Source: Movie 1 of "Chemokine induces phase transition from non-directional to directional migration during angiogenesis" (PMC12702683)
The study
The authors film the hindbrain capillary network forming in living zebrafish larvae, to learn how the leading (tip) cells of new vessel sprouts move through three-dimensional tissue, and which signals and calcium changes accompany this.

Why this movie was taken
It is part of the basic description of sprout behaviour in larvae with no stated mutation or drug. The larva is Tg(kdrl:TagBFP);Tg(fli1:H2B-mCherry), anaesthetised, mounted in agarose and filmed by confocal microscopy from 3 days post fertilization. Cyan is TagBFP in endothelial cells; magenta is H2B-mCherry in endothelial nuclei; strong overlap looks white. The cyan signal was masked to endothelial regions to remove non-specific signal. The paper follows a sprout from the primordial hindbrain channel (PHBC) in a region with central arteries (CtAs); no vessel is labelled in the frames. Single panel, dorsal view, anterior to the top. The printed clock runs from 0:00:00 to 19:00:00 (19 h) over 80 frames. Scale bar 10 µm.

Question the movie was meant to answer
How do the nucleus and protrusions of a sprouting tip cell move over time, and how does the sprout relate to the surrounding vessels?

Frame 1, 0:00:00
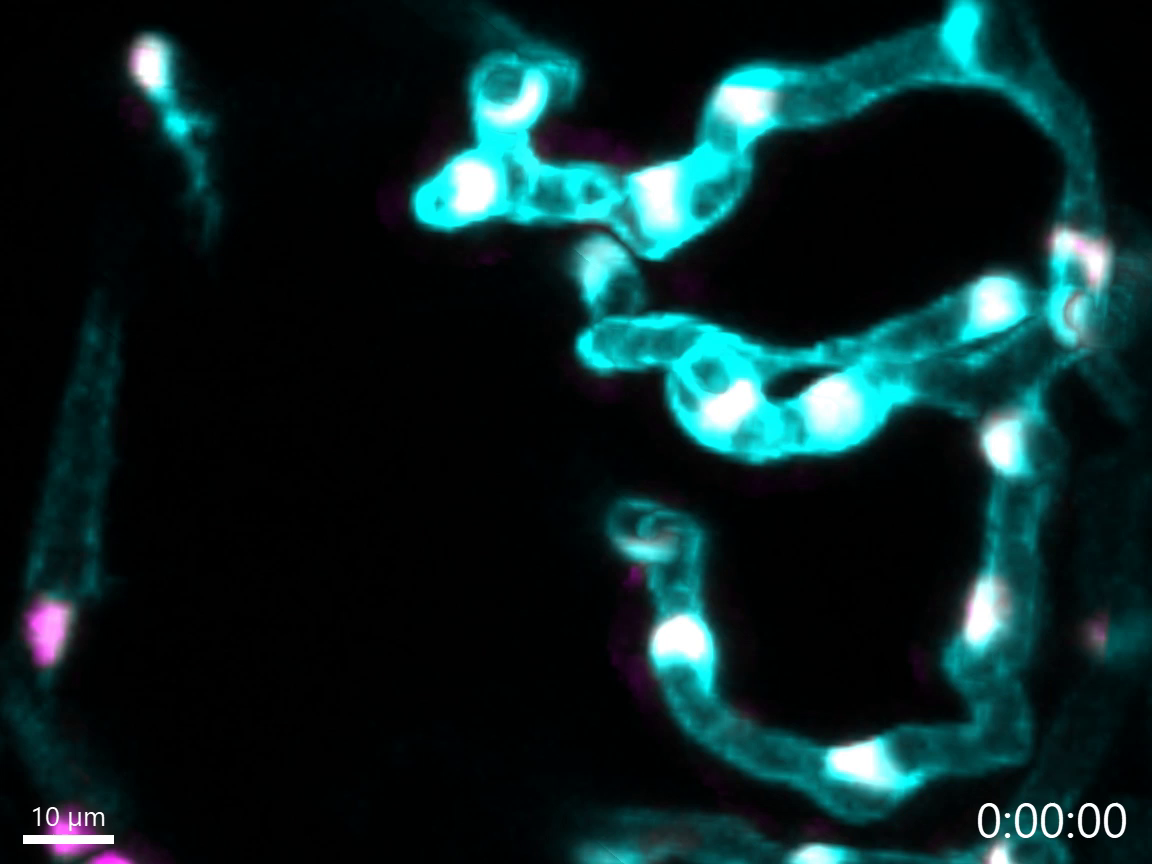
The developing hindbrain gains its capillaries when endothelial cells leave the primordial hindbrain channels and invade the neural tissue as central arteries. In zebrafish, Vegf and Wnt signals are known to promote this invasion. A tip cell probes with protrusions and pulls its nucleus and body forward, while the cells behind it stay connected and form a tube. kdrl:TagBFP outlines the endothelial cytoplasm and H2B-mCherry marks each nucleus, so the film can test whether protrusion and nuclear advance are coupled, and how a sprout steers among existing vessels. Neurons, glia and blood are unlabelled, so the dark spaces are largely brain tissue.

At the start, much of the network is already built. Curved capillaries have bright walls around dimmer cores, which suggests open lumens, though blood flow cannot be judged. Single nuclei bulge along them at intervals, as expected of thin-walled tubes made from few cells. The best candidate for a tip cell is a slender, isolated cell across the vessel-poor space from this network: its rounded nucleus sits at the anterior end, and a thin process about 20 µm long, with short side branches and a faint, split end, points posteriorly. Its connection to a parent vessel is not visible and may lie outside the imaged depth. In the middle of the network, a thicker, TagBFP-rich segment with two nuclei already contains cavities, so it is more likely a remodelling tube than a sprout. Several network branches end bluntly, either as true tips or where they turn out of the imaged depth.

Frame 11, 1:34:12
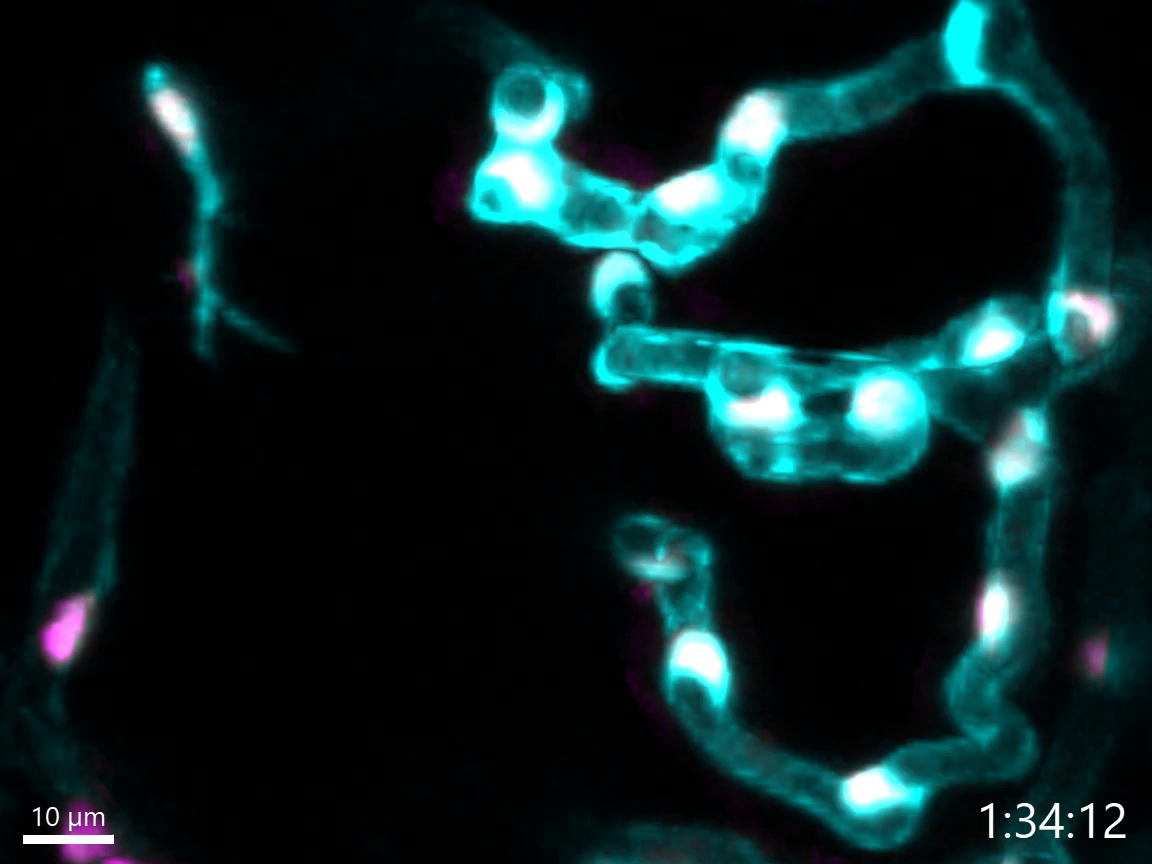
The slender tip cell extends its process posteriorly by roughly 12 µm, with side branches forming along the way and a fork near the end. Its nucleus lags through most of this growth, then elongates and advances a few micrometres along the process late in the interval, leaving some TagBFP-positive cytoplasm behind. Protrusion therefore precedes nuclear advance here. In other migrating cells, actin-driven extension and adhesion come first, and actomyosin or microtubule motors then move the nucleus. The cell's rear connection probably lies outside the imaged depth.

The process heads toward the tapered end of a dim vessel, a possible fusion partner, but no contact is visible. A small, faint H2B-mCherry spot appears beside the process just behind the fork, well apart from the tip cell's own nucleus, so another cell may lie there or pass at a different depth.

In the network, the thick two-nucleus segment widens into a clearer hollow outline, favouring lumen remodelling over a sprout. The blunt end of the branch anterior to it gradually shortens.

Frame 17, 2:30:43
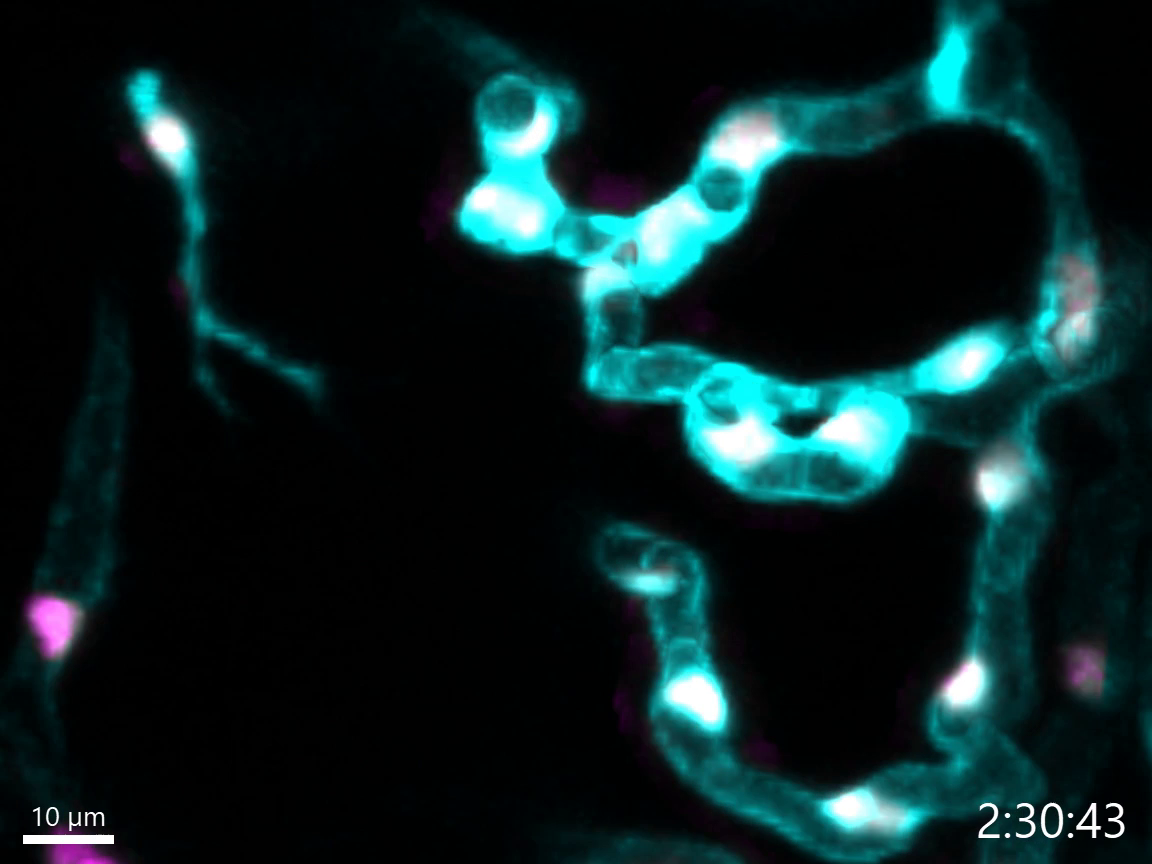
The tip cell now seems to be choosing between two directions. Both branches of its forked process lengthen at first, but then the posterior one thins and its far end comes and goes. The branch angled toward the dense network continues to about 15 µm from the fork, thickens, and frays into fine projections at its end. Such selection commonly reflects better-sustained actin assembly and adhesion in one branch, perhaps biased by guidance cues, though neither is visible here. The dim posterior vessel is therefore a less likely target than I suggested, and no contact has formed.

The nucleus becomes more compact and moves only 1–2 µm farther from the cell's rear, still well behind the fork, so the leading branches again outpace it.

Established vessels are also rearranging: one nucleus in the capillary farther from the sprout shifts gradually about 5 µm posteriorly relative to its neighbour. Endothelial cells can therefore probably migrate within formed tubes, which in other vessels often follows flow cues.

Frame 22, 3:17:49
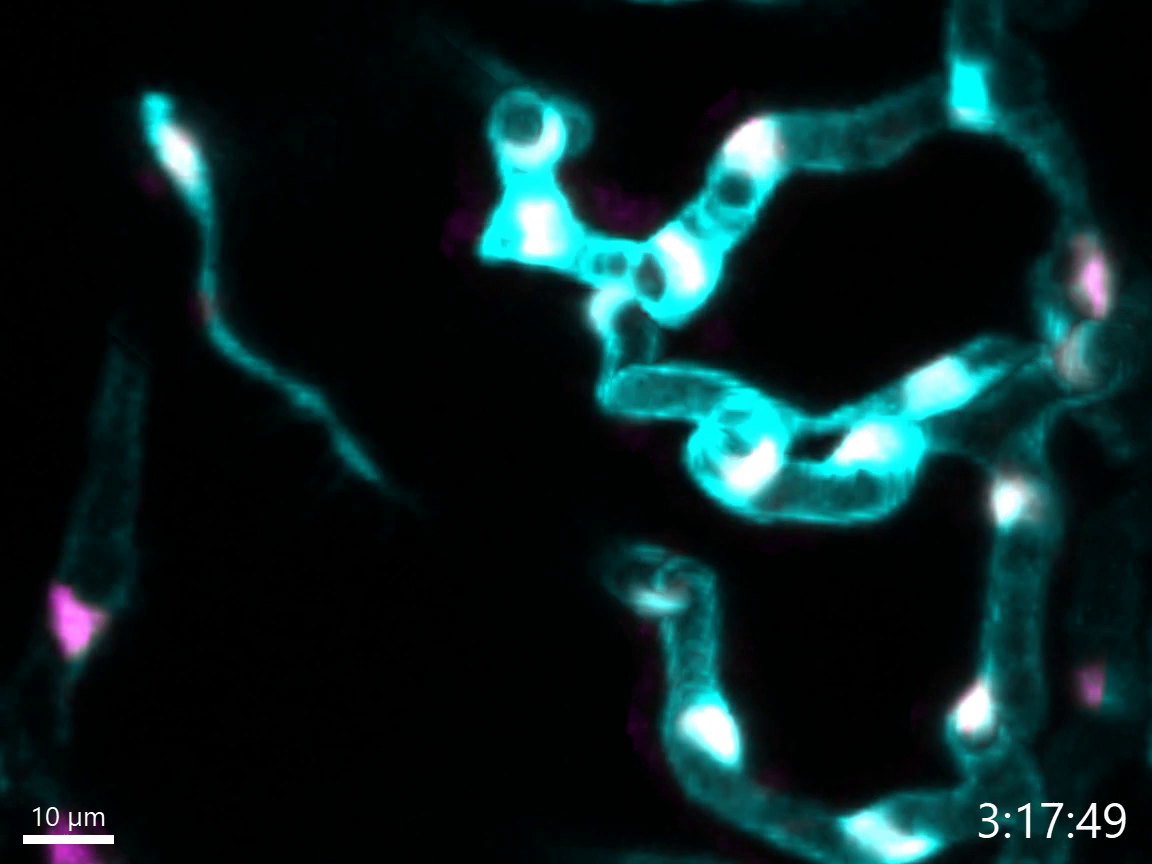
The tip cell has settled on one leading process. The losing posterior branch is gone within about 20 minutes, and the fork becomes a smooth bend. The surviving branch grows steadily from about 15 to 25 µm beyond that bend, after allowing for drift, while fine projections come and go near its end. Probably actin and adhesions now concentrate along one path, and tension in the process smooths out the old branch point.

The nucleus stays near its original place in the cell, so the gap to the leading edge widens: extension still runs without nuclear advance. The process also curves more posteriorly, toward the space beside the blunt-ended posterior capillary. That vessel could be a partner, but about 20 µm separates them and their depths may differ.

In the network, an endothelial cell in the anterior limb becomes more compact as its nucleus shifts about 3 µm away from its neighbour. Hollow spaces become clearer beside and between them, consistent with lumen opening or remodelling.

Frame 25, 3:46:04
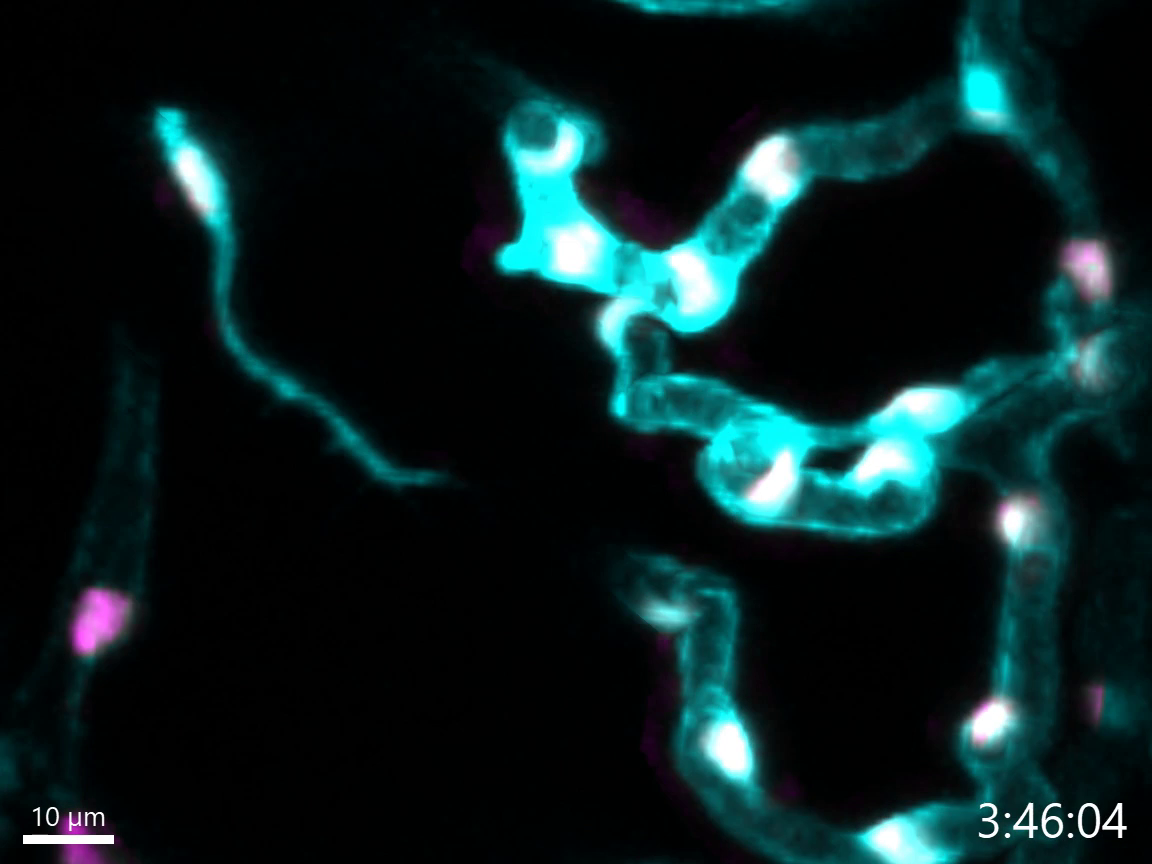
The tip cell is steering by replacing its leading point. The end of its process first advances a little and thickens, with faint projections ahead, then stalls. By 3:36 fine projections extend sideways from it toward the network, and by 3:46 one has become the new leading segment, about 6 µm long, while the old end has shrunk into a sharp bend. This repeats the earlier branch selection on a smaller, faster scale. Probably the projections compete for actin and adhesion, perhaps biased by a local cue. The turn weakens my suggestion of a direct course to the blunt-ended posterior capillary; that vessel is still about 20 µm away.

The nucleus elongates and moves only 1–2 µm forward from the cell's rear, so steering happens without matching nuclear movement.

In the network's anterior limb, the nucleus nearest the sprout moves about 3 µm closer to its neighbour, and the cavities between them narrow. On the neighbour's other side the spacing holds at about 15 µm, and separate cavities seem to merge into one, suggesting local, uneven lumen remodelling.

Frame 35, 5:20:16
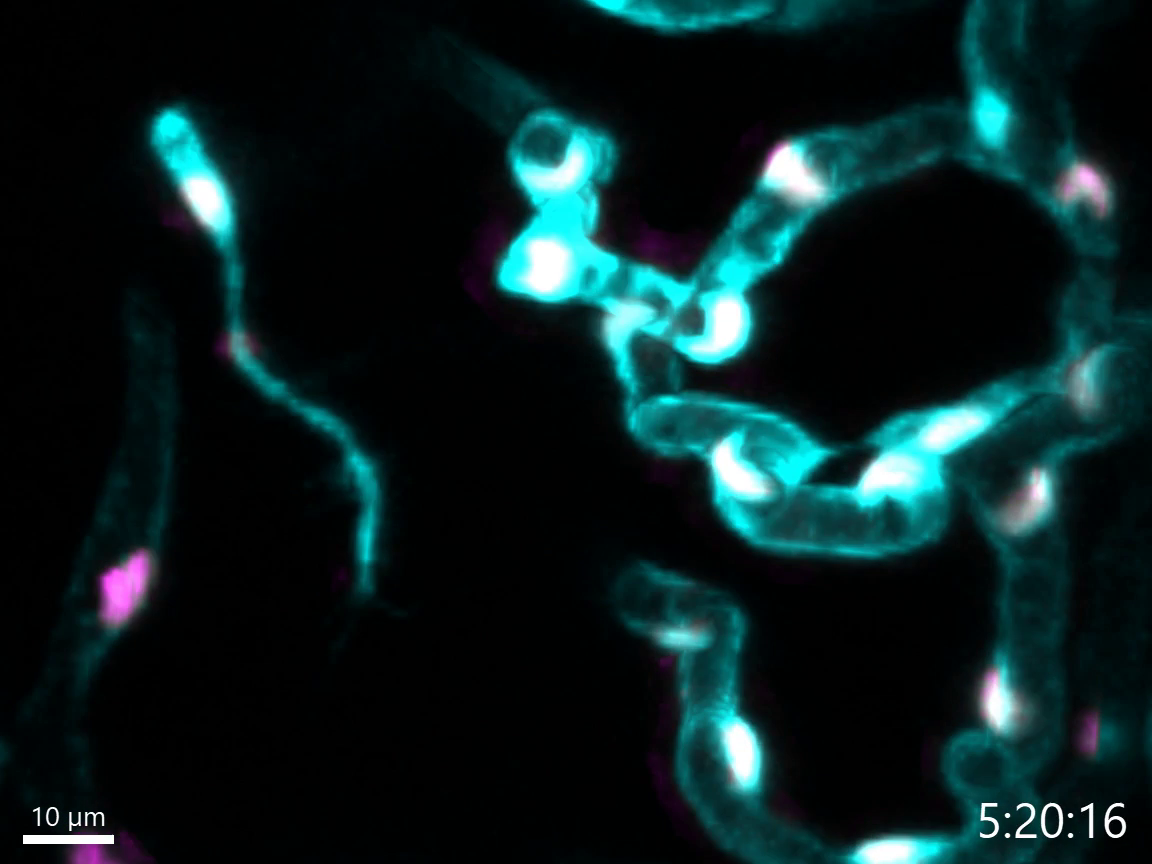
The tip cell reverses its latest choice and redirects growth posteriorly. The network-facing segment stalls, then a projection forms at its bend; by 4:33 this is a branch bearing several fine projections, and by 4:52 the older segment has almost gone. The winner reaches about 15 µm beyond the bend, so the earlier turn was a trial rather than a commitment. Repeated formation and loss of branches probably lets the cell sample cues or adhesion sites. The new tip is farther from the blunt-ended capillary, at nearly 30 µm, further weakening it as a target.

The nucleus gains about 2 µm on the visible rear of the cell but none on the first bend ahead of it, so what changes is mainly the length of cytoplasm behind it. Protrusion continues here without real nuclear transport.

In the network's far vessel, a nucleus travels roughly 8 µm anteriorly, mostly between 4:14 and 4:33, elongating and then compacting, as expected of migration within a formed tube. In the anterior limb, two nuclei separate by about 7 µm, cavities clear between them, and one nucleus becomes crescent-shaped, probably moulded by the expanding lumen.

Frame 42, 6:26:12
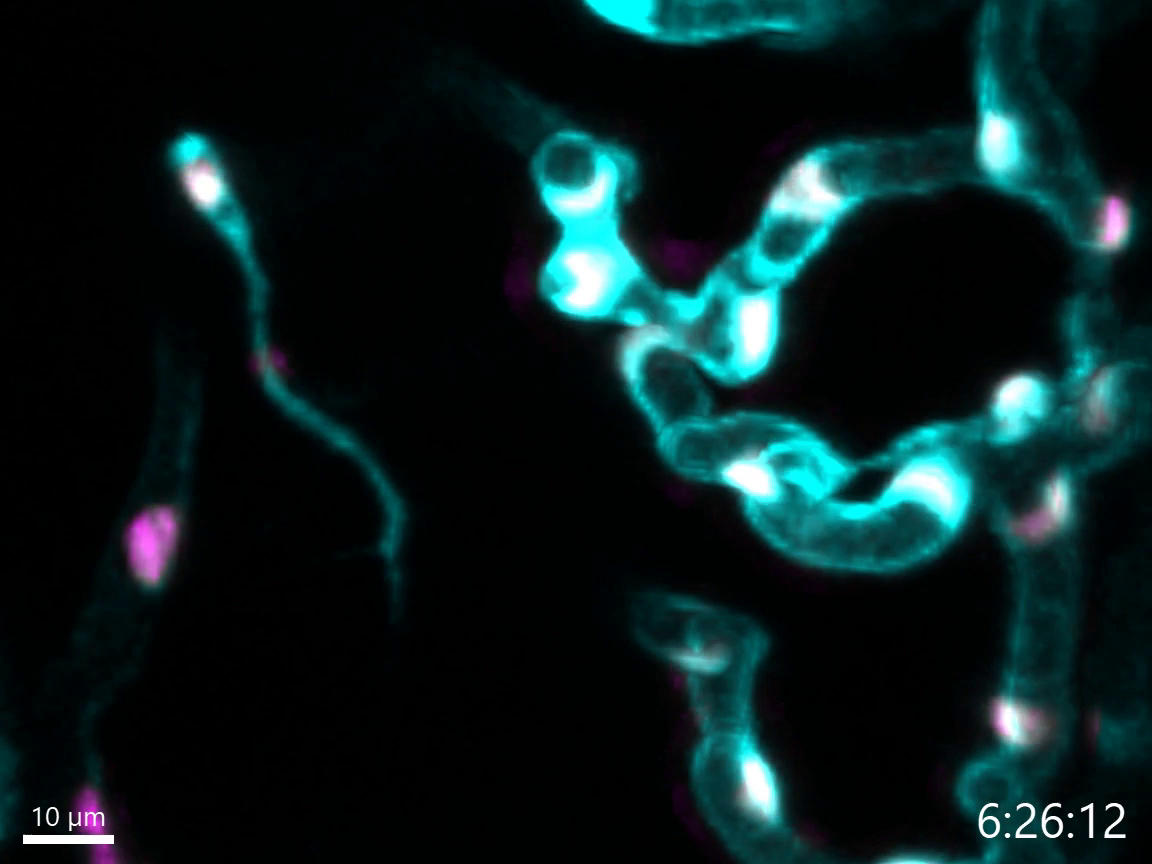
The tip cell draws in its front and its nucleus slides backward, so forward displacement is reversible in both. The leading segment shortens by about 5 µm between 5:20 and 5:57, while its end kinks and thins, then regains about 3 µm by 6:26 with a frayed end and a fine sideways projection. The nucleus begins to retreat after this shortening has started: mostly between 5:48 and 6:16, it rounds up and slides about 5 µm away from the first bend, toward the cell's rear. Perhaps weaker adhesion at the front lowers forward pull on the nucleus, letting rearward tension or cortical contraction dominate. No contact with another vessel forms.

In the dim tapered vessel beside the tip cell, two nuclei move roughly 7 µm anteriorly while roughly keeping their spacing, suggesting coordinated migration toward its tapered end; the trailing one is still partly beyond the field edge.

In the network, the nucleus leading toward the far vessel separates a further 5 µm from its neighbour and rounds up near the junction. The anterior limb now holds a distinct oval cavity bounded by TagBFP-rich cytoplasm, so its lumen may still be discontinuous there.

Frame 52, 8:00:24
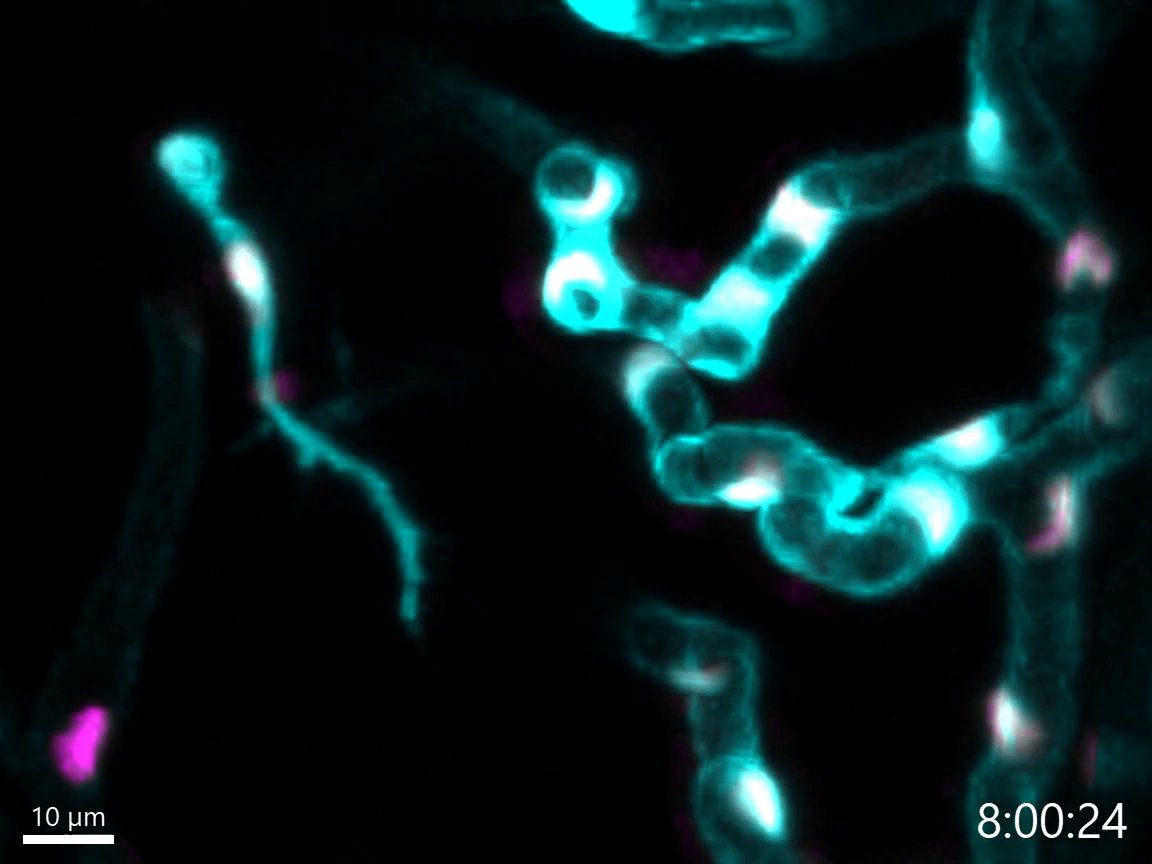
The tip cell now makes its largest nuclear advance so far while its leading edge makes almost no net gain, so the two are only loosely coupled. The process first retracts by roughly 10 µm, losing the segment beyond its last bend by 6:54, then regrows along much the same course with fine side projections, some well behind the tip. Meanwhile the nucleus moves about 9 µm toward the front, about half of it after 7:41, elongating into the narrow process. Probably the anchored process resists backward slip while actomyosin drives the nucleus forward.

A second endothelial cell is joining the sprout from behind. A ring-like TagBFP swelling forms at the rear from about 7:04, and a separate, dimmer H2B-mCherry nucleus comes into view inside it between 7:41 and 8:00. It probably belongs to a follower (stalk) cell; in zebrafish, neighbouring cells are known to follow a tip cell and keep it connected to the parent vessel (PMC4720519).

In the dim vessel, the leading nucleus travels a further 18 µm or so to the tapered end and largely leaves view. The trailing one first closes up behind it, then stalls from about 6:45, so their spacing was temporary.

In the network, the nucleus near the far-vessel junction elongates and retreats about 5 µm, reversing its recent migration. Anterior-limb nuclei converge, but a cavity persists between them.

